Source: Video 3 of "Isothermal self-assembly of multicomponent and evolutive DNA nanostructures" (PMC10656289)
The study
The authors mix a long M13 DNA scaffold with short staple strands designed to fold it into a chosen shape (DNA origami), and test what happens at constant temperature in a magnesium-free buffer with NaCl. No cells are filmed.

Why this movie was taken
To follow individual origamis in real time. Sharp-triangle origamis made without the staples of one side (Λ shape, with a free unfolded M13 fragment) were held by cholesterol anchors on a DOPC lipid bilayer on mica. Staples for the missing side were added at t = 0 (Tris-acetate, 1 mM EDTA, 100 mM NaCl, about 26 °C). Tapping-mode AFM in liquid; colour shows height, presumably brighter = higher (scale 0–10 nm until 47 min, then 0–7 nm). This is a 375 × 375 nm crop of Video 1 around the origami labelled C in the paper. One scan about every 3 min; Video 1 covers 223 min. Image resolution changed at 41 min; buffer was added at 63, 144 and 161 min, and more staples after 170 min. No printed clock.

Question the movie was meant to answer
Does the shape of this origami change after the staples are added and, if so, where and in what order?

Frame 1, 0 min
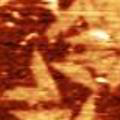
The system is a DNA origami caught partway to its designed shape. A long M13 scaffold strand is folded by short staples that each base-pair with separate scaffold stretches and pull them together; in a complete sharp triangle they make three flat sides joined at the corners. Here the staples of one side were left out, so that part of the scaffold stays single-stranded, flexible and probably partly paired with itself. Cholesterol anchors hold the structure to a lipid bilayer, where it should keep some lateral mobility. In NaCl without magnesium, DNA repulsion is screened less strongly, which may let staples unbind and rebind at about 26 °C. The experiment asks whether newly added staples can find the free scaffold and fold the missing side.

At staple addition, the best-resolved origami, probably C, has two straight, flat sides meeting at one sharp corner, with no third side closing the gap between their free ends. Small raised patches and a short curved feature lie beyond the tip of its upright side. These could be compacted free scaffold, but they could also be loose DNA or other adsorbed material, since similar patches lie elsewhere. Neighbouring origamis crowd around it, one showing a similar open angle, so contact could hinder its movement.

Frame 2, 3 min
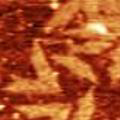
Three minutes after staple addition, the missing side has not formed. Origami C keeps its two flat sides, sharp corner and open angle, so the folded part stays stable in the magnesium-free buffer. It and its neighbours have shifted the same way by similar amounts, which fits drift of the scanned area better than movement of C across the bilayer.

The change is in the loose material. The curved feature beyond the upright side's tip is no longer recognisable, and a faint thread now runs from that tip toward a neighbouring origami. A short projection appears near the free end of the other side, and a small raised spot on the outer edge by the corner. Unfolded scaffold fluctuating and picking up its first staples could look like this, but so could mobile loose DNA; the thread lies along the apparent scan direction, so it may be partly a scan artefact. Staples may already be binding, because a few short duplexes need not give a side visible to AFM.

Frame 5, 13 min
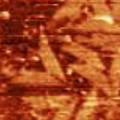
Origami C does not start closing in this interval. Its two sides stay straight and meet at nearly the same angle from 3 to 13 min, with no third side between their free ends. Staples may already be on the free scaffold, but not enough to build a visible side or pull the ends together.

The thread, side projection and corner spot noted at 3 min are gone by 7 min, so they were probably loose DNA or scan artefacts rather than early folding. Spots now lie beyond the upright tip, but this scan is noisier, so they are weak evidence for scaffold.

The clear event is among the neighbours. Between 7 and 10 min, another folded body appears between the bent neighbour and the origami below it. The bent neighbour shifts and rotates slightly, and the two remain in contact at 13 min. The newcomer may have slid in along the fluid bilayer or landed from the solution, anchored by its own cholesterols; one scan cannot tell these apart, and new bodies are also appearing elsewhere on the bilayer in the wider recording. Either way, crowding near C's corner has increased.

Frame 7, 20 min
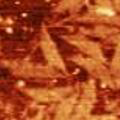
Origami C may now be showing the first trace of its missing side, though only in one scan. At 20 min a faint, thin strand crosses the gap from the inner edge of the upright side toward the free part of the other side, marking off a small triangular space. At 13 and 17 min only scattered spots and short streaks lay there. The strand runs obliquely to the scan lines, so it is unlikely to be a simple streak. It lies roughly where the inner edge of a complete third side would run, so staples may have pulled part of the free scaffold into a few duplexes. Stretched scaffold or loose DNA could look the same; persistence will decide.

The two folded sides keep their angle, so any early folding has not yet drawn them together. Below C, two neighbours separated by a clear gap until 17 min now touch, probably by sliding on the bilayer. Spots around C's corner change every scan, as expected for loosely held material.

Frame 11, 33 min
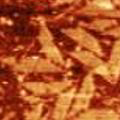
Origami C is still open, but its free scaffold probably does stretch across the gap from time to time. The faint strand of 20 min is not recognisable at 23 and 27 min. A similar one is back at 30 min and, weaker and more broken, at 33 min, running from the inner edge of the upright side toward the other side. Its return along nearly the same line makes stray loose DNA less likely. Scaffold joined to both sides, perhaps carrying a few staples, could fluctuate between a taut, visible state and a slack one too mobile to image, although uneven scan quality could also hide it.

The two sides keep their lengths and angle, so no side-wide sheet of duplexes has formed. Small raised spots in the gap and around the upright tip at 33 min may be compacted scaffold, but such spots have come and gone throughout. The neighbours stay packed beside C without a clear change of arrangement; the slits between them mainly look sharper than at 20 min.

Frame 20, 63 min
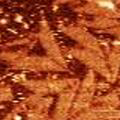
Origami C has probably begun to build its missing side, starting along the inner edge. The strand across the gap is hard to recognise at 40 min, but from 43 to 63 min it returns in every scan on nearly the same line, joining the inner edge of the upright side to the other side and outlining a small triangular hole like that of a complete triangle. It is already back at 43 min, before the visibly finer scans begin at 47 min, so sharper imaging alone does not explain it. Its persistence suggests that staples now hold scaffold that earlier fluctuated.

Outside this strand, irregular, branched material extends toward the free end of the other side and remains, changing shape, through 63 min. It is probably partly stapled scaffold, with outer helices not yet packed into a flat sheet. The two folded sides keep their angle, so the new side seems to be filling an existing gap. The slit between the two neighbouring bodies closes by 60 min, probably by closer packing.

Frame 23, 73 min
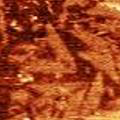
Origami C's new side is still loosely held, not a settled sheet of duplexes. The strand closing the small triangular hole loses its clear outline at 67 and 70 min, when raised spots sit in the gap, and at 73 min irregular material again bounds the hole. Staples may be releasing and recapturing the scaffold, but the buffer added at 63 min could also have stirred the loose DNA or degraded imaging.

At 73 min this material forms two rough branches around a darker slit, extending from the upright side toward the free part of the other side. They are probably partly stapled scaffold whose helices are not yet packed together, although one noisy scan cannot show net growth. A short sideways extension at the upright tip at 67 min does not persist, so it is weak evidence for folding there.

The folded part itself now moves. Between 70 and 73 min the upright side leans about 6–8° toward the gap, from roughly 65° to 58° against the other side, close to the 60° of the designed triangle. C and its neighbours also shift together, which is drift, but a neighbour's edge just below C keeps its tilt, so the lean is C's own. The corner is probably a flexible hinge; scaffold shortened by staples may be pulling the two sides together, although disturbance from the added buffer could do the same.

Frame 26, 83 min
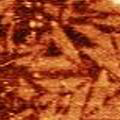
Origami C's new side is probably becoming more firmly held around its inner edge, while its outer part is still reorganising. The small triangular hole is bounded again at 77 min, is blurred but recognisable at 80 min, and has its sharpest outline so far at 83 min. That fits staples recapturing scaffold after the loose interval at 67 to 70 min, although the clearer scan also helps.

Beyond the hole, the material changes form in every scan: one separate outer strand at 77 min, two or more thin lines along the scan direction at 80 min, then a ragged but more continuous patch reaching toward the upright tip at 83 min. Partly stapled helices drawing together could do this, but one scan is not proof. A dark wedge still separates this patch from the other side's free end, so that corner is not closed. A curved strand farther out persists from 77 to 83 min; it may be unfolded scaffold or a neighbour's edge. The two original sides keep their angle.

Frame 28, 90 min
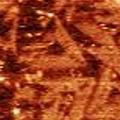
Origami C's new side probably now gains material at the end the 83 min note called open, next to the free end of the other original side. The dark wedge there is largely filled at 87 min by ragged material that merges with that side, and it stays mostly filled at 90 min. Staples linking the free scaffold to the folded side would close this corner first. The material still breaks into thin lines along the scan direction at 90 min, so its helices are probably mobile rather than packed into a sheet.

The small triangular hole blurs at 87 min and is clear again at 90 min, so its inner boundary survives while the outer part rearranges. Toward the upright tip the new side remains incomplete: a dark gap with scattered, changing spots lies between the patch and the tip. The strand farther out is a longer, straighter band at 90 min, which favours a neighbour's edge over unfolded scaffold. The two original sides keep their angle.

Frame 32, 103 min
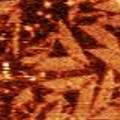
Origami C holds its new inner edge more firmly in this interval, but the outer part of the new side has not consolidated. A band leaving the inner edge of the upright side, well below its tip, reaches the other original side in every scan from 93 to 103 min, and the small triangular hole is sharply bounded at 100 and 103 min. Staples have probably secured the innermost helices first.

Farther out, the material still rearranges. By 93 min it has split into a branch and the original side, with a dark slit between them; the branch is separate at 100 min and only thin lines remain there at 103 min. The wedge filling described at 90 min was therefore temporary, probably weakly stapled scaffold. The stretch toward the upright tip stays open, with only scattered spots.

The straight band farther out keeps its form, supporting a neighbour's edge. Below C, a dark hole opens clearly among the neighbours by 103 min, perhaps as bodies shift.

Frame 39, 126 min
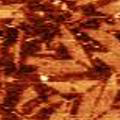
Origami C's new side keeps its inner anchorage but still does not consolidate into a full side. A band from the inner edge of the upright side bounds the small triangular hole in most scans. The hole is sharp at 113 min, partly filled at 123 min and only loosely closed at 126 min, so the 103 min note overstated how firmly this edge is held.

Farther out, a short bar beside the other original side, separated from it by a dark slit, appears at 107 and 110 min and returns from 120 to 126 min. At 113 min a ragged, more continuous patch replaces it. The bar follows the scan direction, but its recurring position suggests real, partly stapled helices switching between loose arrangements, probably as staples exchange. The stretch toward the upright tip stays open.

The two original sides keep their angle. Below C, the hole among the neighbours shrinks to a slit by 110 min and stays narrow, consistent with closer packing.

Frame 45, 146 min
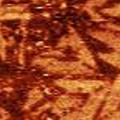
Origami C's new side briefly takes its best-aligned form so far, then loosens again. At 130 min material slopes from the inner edge of the upright side, and by 133 min an almost continuous oblique band runs from near the upright tip to the free part of the other side, sharply bounding the triangular hole. Staples have probably aligned several scaffold segments along the designed direction. The gap holds no more visible material than in the ragged scans of 87 to 113 min, and the stretch beside the upright tip is still mostly empty, so this looks like better order rather than net growth.

The band is not locked in. At 136 min the separate bar beside the other side is back; at 143 min the outer material is lumpy, and at 146 min the hole is partly filled. Weakly held helices probably keep exchanging staples, although the noisy 140 min scan and the buffer added at 144 min limit this reading.

The original sides keep their angle. The narrow strand farther out persists, reaching the folded body above it from 130 min, which suggests it belongs to a neighbour.

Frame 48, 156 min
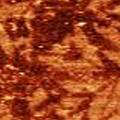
Origami C's new side keeps its link near the upright tip, but its helices are still not locked into a flat sheet. At 150 min a narrow sloping strand leaves the upright side not far below the tip and runs round a wider, irregular hole. By 153 min the hole is small, dark and triangular again, with paler, ragged material on its outer flank. At 156 min the upper part of that flank looks fuller, with a sloping outer edge against a largely empty gap, while the hole blurs. Staples probably hold this stretch of scaffold near its designed path while neighbouring duplexes exchange. One scan cannot show lasting growth.

Toward the free end of the other side, the material is still ragged, with thin lines along the scan direction, so that corner is not settled. The original sides keep their angle. The neighbour's narrow strand is long and straight at 153 min but broken at 156 min, perhaps because it moved or because this scan is noisy.

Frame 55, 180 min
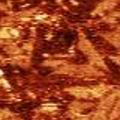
Origami C's new side loses its attachment near the upright tip in this interval, so the link stressed in the 156 min note was not locked in. Material sloping from the upright side bounds the triangular hole from 160 to 166 min, though its outline keeps changing, and a fainter version remains at 173 min. By 176 min a dark slit separates most of this material from the upright side. At 180 min that side stands as a clean, narrow strip, and only a few raised spots lie where the band had joined it; the hole now opens into the gap.

Toward the other original side, a thin bar survives beside it across a dark slit, so some scaffold there probably remains partly stapled. Staples probably detached from the inner segments, letting the scaffold go slack. The loosening follows the staple addition after 170 min, but handling disturbance or tip force could contribute, and slack scaffold may still connect both sides unseen. The original sides keep their angle, showing the folded part is far more stable.

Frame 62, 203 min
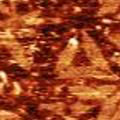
Origami C appears to snap its missing side into place in one step, between the 200 and 203 min scans. Through 200 min the gap near the upright tip stays open, with a short, changing bar lying along the other original side. At 203 min that bar is gone, and a broad, straight side rises from that side's free end to close beside the upright tip, framing a triangular hole; its whole length fills within one scan. The loosely stapled helices probably swung into the designed direction and packed together cooperatively, each correct staple making the next easier to bind; simulations of a small origami show a similar collapse by cooperative zipping (PMC11001925). The loosening at 180 min may have released a trapped arrangement, perhaps helped by the added staples.

The knob at the new side's upper end is probably scaffold still compacted: a raised spot has sat at that same place relative to C in every scan since 186 min, with a thread attached at 193 min, so it is more likely tethered to C than passing debris. That corner is not yet fully joined. Earlier bands loosened, so persistence must confirm this one.

The neighbour facing C goes the other way. Its thin side had joined its other arm and by 196–200 min nearly enclosed a small triangle; at 203 min only ragged material is left there, so partly formed sides can still come undone.

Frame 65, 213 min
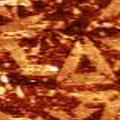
Origami C keeps its new side, so the fold reported at 203 min was not another transient arrangement. The side is broken up in the noisy 206 min scan, but its lower part and the triangular hole remain, and by 210 min it is straight again with the knob still at its upper end. At 213 min the knob is gone and the side tapers up alongside the upright tip, giving three sides around a sharply bounded hole. A dark notch still parts the two near the apex, so the last corner is closing but not closed. The compacted scaffold in the knob was probably drawn out and stapled as the helices packed, although its raised material might simply have detached. At AFM resolution, a few staples could still be missing.

The neighbour facing this side is trying to rebuild the side it lost by 203 min: a short branch is back at its lower end at 206 min and remains, thin, at 210 min. A bar with its own raised end then also leaves that lower end at 210 min, and by 213 min the bar is broad and reaches toward C while the branch is faint. The bar may be scaffold partly stapled at a wrong, wider angle, but a separate body or loose DNA could also have stuck there.

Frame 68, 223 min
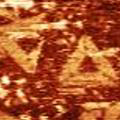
Origami C finishes closing its corner, and its neighbour builds its side again. At 216 min a dark slit still separates C's new side from the upright tip. By 220 min the slit has shrunk to two small pits that persist at 223 min. Staples have probably zipped the two sides together, although a few could still be missing. All three sides now hold around the triangular hole.

The neighbour's side returns at the angle it had before 203 min. At 216 min it is a streaky, thin upright branch, while the wide-angled bar with its raised end is still beside the lower corner. By 220 min a straight side encloses a small triangle again, and the bar has shrunk to raised material by that corner, which is gone at 223 min. Scaffold may have moved from the bar into the side, but because branch and bar coexist, the bar could also be separate material that detached. The side's loss and rapid return fit weakly stapled helices that pack together or come apart as a group. Its far corner looks open at 223 min.

A narrow strand now touches or crosses C's upright side, probably from a shifted neighbour, yet C keeps its shape.

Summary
Short staples fold M13 scaffold by pairing with separate stretches of it; without magnesium, near 26 °C, they can probably still unbind and rebind. Origami C starts with two flat sides meeting at a sharp corner and a gap where the third belongs. A faint strand crosses the gap at 20 and 30–33 min, probably scaffold stretched between the sides. From 43 to 63 min it persists and outlines a small triangular hole. Between 70 and 73 min the two original sides lean together by about 6–8°, to near the designed 60°, and then hold. For the next 100 minutes the new material keeps rearranging: it is ragged at 90 min, an almost continuous band at 133 min, and loose again by 146 min. At 176–180 min it loses its link to the upright side, leaving a bar beside the other side. Between 200 and 203 min a broad third side appears. Its knob is gone at 213 min, and its slit with the upright tip shrinks to small pits by 220–223 min.

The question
Yes: origami C changes from an open Λ to a closed triangle. Nearly all the change is in the missing side; the existing corner only narrows slightly. The movie answers the overall change clearly, as 0, 203 and 223 min show, but the order only partly. Partly folded material first bounds the inner edge of the gap (20–63 min), the corner narrows (70–73 min), and the outer part fluctuates (67–173 min). The link to the upright side opens at 176–180 min, the full side appears within one scan at 203 min, and the corner at the upright tip closes last (213–223 min). Folding is therefore not steady growth. Often noisy scans about three minutes apart cannot show individual staples or the path between 200 and 203 min, and extra staples after 170 min confound what triggered completion. Extra staples are not always needed: origami B in the companion movie shows a third side by about 63 min. Times here follow frame number; the clock on the whole-field movie reads up to 8 min earlier around 30–50 min, but within 1–2 min after 160 min.

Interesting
First, C's partial side lets go of the upright side about 25 minutes before the side is completed. Release of a misfolded arrangement may have helped correct folding. I am moderately sure of the loosening but unsure of its cause, since staples were added shortly before and a scanning tip can break even strong bonds on origami (PMC7496922). Adding buffer alone, and comparing scanned with unscanned origamis, would test this.

Second, a raised spot stays at one place beside C's gap from 186 min, becomes the knob where the last corner closes, and disappears by 213 min. Its fixed position makes tethered, compacted scaffold more likely than debris; I have moderate confidence. Omitting that corner's staples should preserve a scaffold knob, and tagging those staples would time their binding.

Third, the neighbour nearly encloses a small triangle by 196–200 min, loses that side at 203 min and regains it by 220 min, while a wide-angled bar comes and goes at its corner. Sides may pack and come apart as a group, though the bar could be separate material; I have low to moderate confidence. Faster AFM of sparse, isolated origamis would distinguish these.

